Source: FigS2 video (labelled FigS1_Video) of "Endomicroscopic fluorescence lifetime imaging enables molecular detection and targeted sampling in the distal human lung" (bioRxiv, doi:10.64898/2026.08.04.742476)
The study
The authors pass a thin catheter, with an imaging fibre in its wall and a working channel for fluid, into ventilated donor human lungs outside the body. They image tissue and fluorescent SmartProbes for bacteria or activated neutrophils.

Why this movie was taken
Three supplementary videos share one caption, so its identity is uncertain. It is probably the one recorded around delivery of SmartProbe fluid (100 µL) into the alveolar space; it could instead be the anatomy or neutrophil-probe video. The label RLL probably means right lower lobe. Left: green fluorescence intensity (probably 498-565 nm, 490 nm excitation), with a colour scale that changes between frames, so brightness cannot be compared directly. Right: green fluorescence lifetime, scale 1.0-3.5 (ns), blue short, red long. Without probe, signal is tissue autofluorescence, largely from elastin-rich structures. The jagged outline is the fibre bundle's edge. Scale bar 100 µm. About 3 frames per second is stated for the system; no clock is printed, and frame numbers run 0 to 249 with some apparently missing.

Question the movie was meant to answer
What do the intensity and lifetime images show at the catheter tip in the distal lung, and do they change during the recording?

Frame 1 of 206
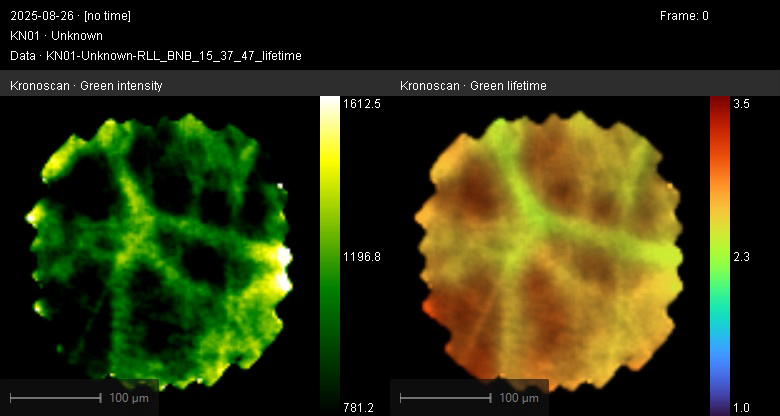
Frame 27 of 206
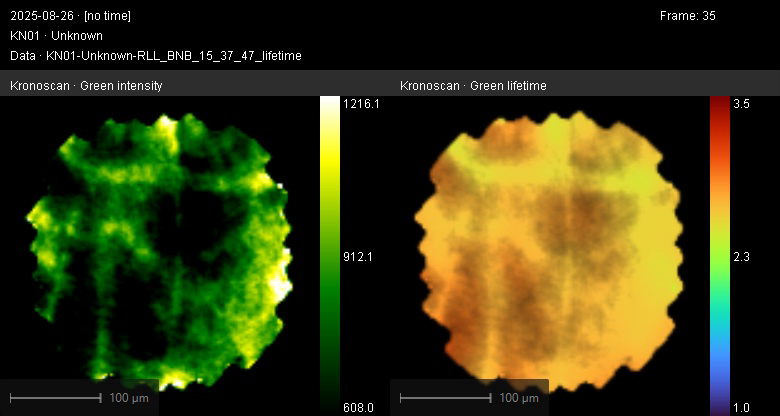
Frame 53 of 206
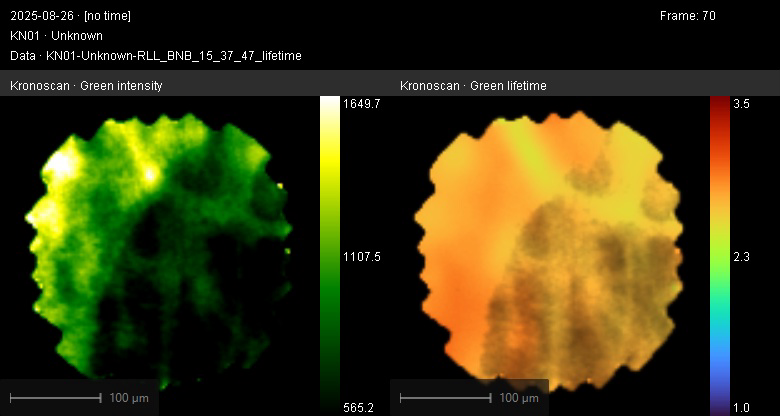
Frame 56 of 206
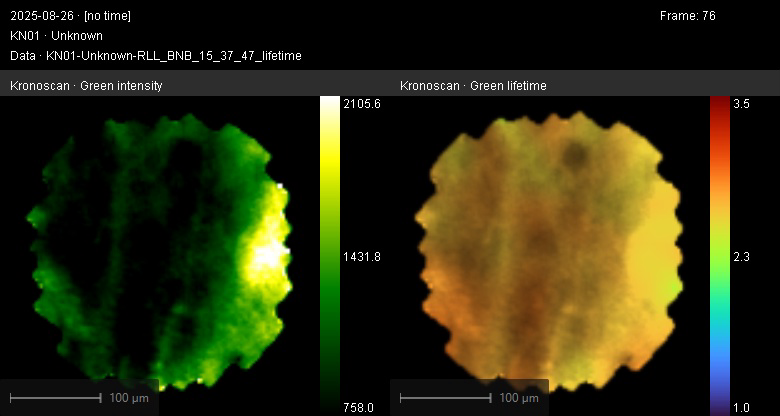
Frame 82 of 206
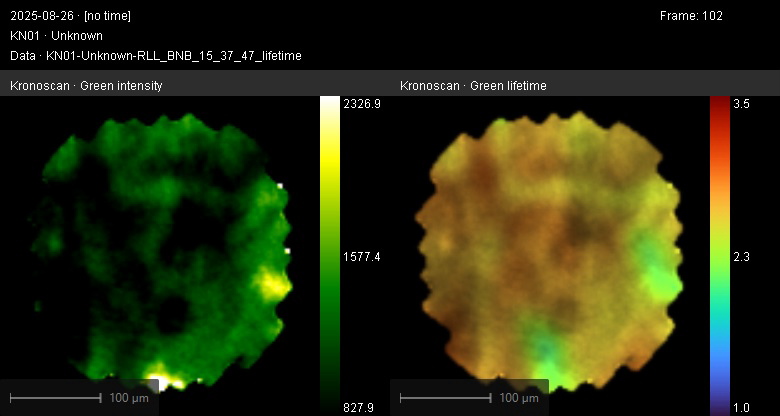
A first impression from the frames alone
Airspaces read longer in lifetime than their septa early on, but not at the end. Frames: at frame 1 the gaps read about 2.8-3.0 ns and the strands 2.4-2.5 ns. In frames 166-170 the space just outside the wall's bright rim reads about 2.9-3.0 ns, longer than the rim (2.6-2.7 ns). In frame 206, once wall frames have left the average, the large airspace and its border read nearly alike (about 2.1-2.3 ns), and the display floor is about 195 against 781 at frame 1. Knowledge: out-of-focus tissue and crosstalk between fibre cores fill gaps in any fibre image. Inference: if deep tissue alone made gaps read long, the final airspace should probably do so too. A separate diffuse component of longer lifetime may have been present earlier and absent at the end: lining fluid, dilute probe, plasma-like exudate, or a cellular or collagen-rich wall behind the gap. Different anatomy at the end is the main rival explanation.

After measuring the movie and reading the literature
Airspaces read longer early; probe haze likely
In one film of a donor lung given a neutrophil dye, gaps between tissue strands often show a longer-lived glow than the strands, but not at the last site viewed nor in a film of the same lobe made about five minutes earlier; leftover dye in the airspace fluid is the likeliest, though untested, cause.

The question is whether distal airspaces carried a separate long-lived glow early in this recording that was gone by the end. What is untested comes first: there are no raw decays, no second post-NAP movie and no return to the same site, so the source of the light and the reason for its absence are inferred.

The supplement settles which movie this is: Fig S5, recorded after activated neutrophils and then NAP were instilled. A movie of the same lobe about five minutes earlier is Fig S1, 'normal lung tissue', taken here as baseline.

In frame 1 gaps read 2.83 ns and strands 2.57. A difference above 0.10 ns is seen in 30 of 55 frames 1-55, but 9 of 55 show none or the reverse. It is seen in 4 of 183 baseline alveolar frames and 0 of 6 final frames, which are one scene. Between them, short-lived bright spots inflate the contrast; with those regions masked it is 50 of 92 frames.

One trap had to be cleared. The lifetime panel behaves like a trailing, photon-weighted average of about ten frames, so the final airspace seems long (+0.25 ns) until frame 200 and then drops to +0.03 with little change in the picture. Frame 1 starts the file and is least averaged.

If even light lies over tissue, intensity times lifetime rises with intensity along a line whose slope is tissue lifetime. Frame 1 gives 2.08 ns, like baseline (1.97-2.11) and the last scene (2.11), with intercepts of 513, 28-51 and 7-14 counts.ns. But five other early frames give 2.24-2.38. Averaging reproduces this in frames 12-27, not in frames 2-4 or 36-47. A fixed uniform layer is therefore too simple; patchy light or changing tissue must contribute.

NAP remains likeliest (0.65). It carries quenched fluoresceins; Fig 3 prints a background shift from 2.43 to 2.70 ns after NAP in lung; delivered fluid in another lung reads 3.1-3.46 ns; and gaps hold 732 counts in frame 1 against about 300 at baseline. Dimness is not the cause: final gaps at 105-135 counts read short. Anatomy is the main rival (0.18), and other fluids cannot be told from NAP. The baseline scale is labelled inconsistently, which weakens the absolute match though not the small contrast.

The source describes 'painting' for NBD-PMX (Figs 4 and S4) and shows the NAP shift without comment. This is a background effect relevant to fixed cut-offs such as 2.5 ns, not new lung biology.

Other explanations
1. Different anatomy (long-lifetime cellular or collagen wall behind or beside gaps): 0.18. For: the view moves; frames 36-47 break the uniform-layer model; wall frames 170-173 have local slopes 2.45-2.52. Against: baseline scaffold of the same lobe lacks the contrast; gap counts are raised.
2. Temporal averaging alone: 0.07. Shown to create the apparent contrast in frames 191-200 and carry-over in 163 and 174. Does not explain frame 1 at the file start.
3. Other fluid (lining fluid, exudate, perfusate, neutrophil suspension): 0.08. Not separable from NAP in these data.
4. Low counts or fibre background: 0.02. Against: final gaps at 105-135 counts read 2.14-2.16 ns; no-contact frame about 37 counts.
5. Out-of-focus tissue and core crosstalk fill gaps in every movie but did not lengthen them at baseline or at the end; not sufficient alone.

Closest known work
Nearest: the source preprint 10.64898/2026.08.04.742476 (opened): 'painting' of lung lifetime by NBD-PMX, and an unremarked NAP background shift in Fig 3. Left as new: gap-versus-strand difference in one NAP movie, its absence at the last site, and the additive test.
PMC6363193 (opened, passages): NBD-PMX bacteria at 4.0 ns against 2-3 ns lung background in ex vivo human lung; labelled bacteria, not airspace light.
PMC7806726 (opened, passages): NAP design, three quenched fluoresceins released by elastase; no lifetime passage returned.
PMC7485201, PMC6485003 (search results only, not opened): other probe and contrast work in human lung.

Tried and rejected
Low-count bias and fibre background (rejected, above). Gap contrast in frames 191-200 as real (rejected: leftover averaging). A fixed, spatially uniform layer through the early movie (rejected by frames 2-4 and 36-47). Using frames 56-147 unmasked (rejected: short-lived spots inflate contrast; masked count 50 of 92). Undoing the average for frame 191 (unstable, 2.55-4.12 ns). Literature searches found no report of this airspace effect; open-access titles and abstracts only.

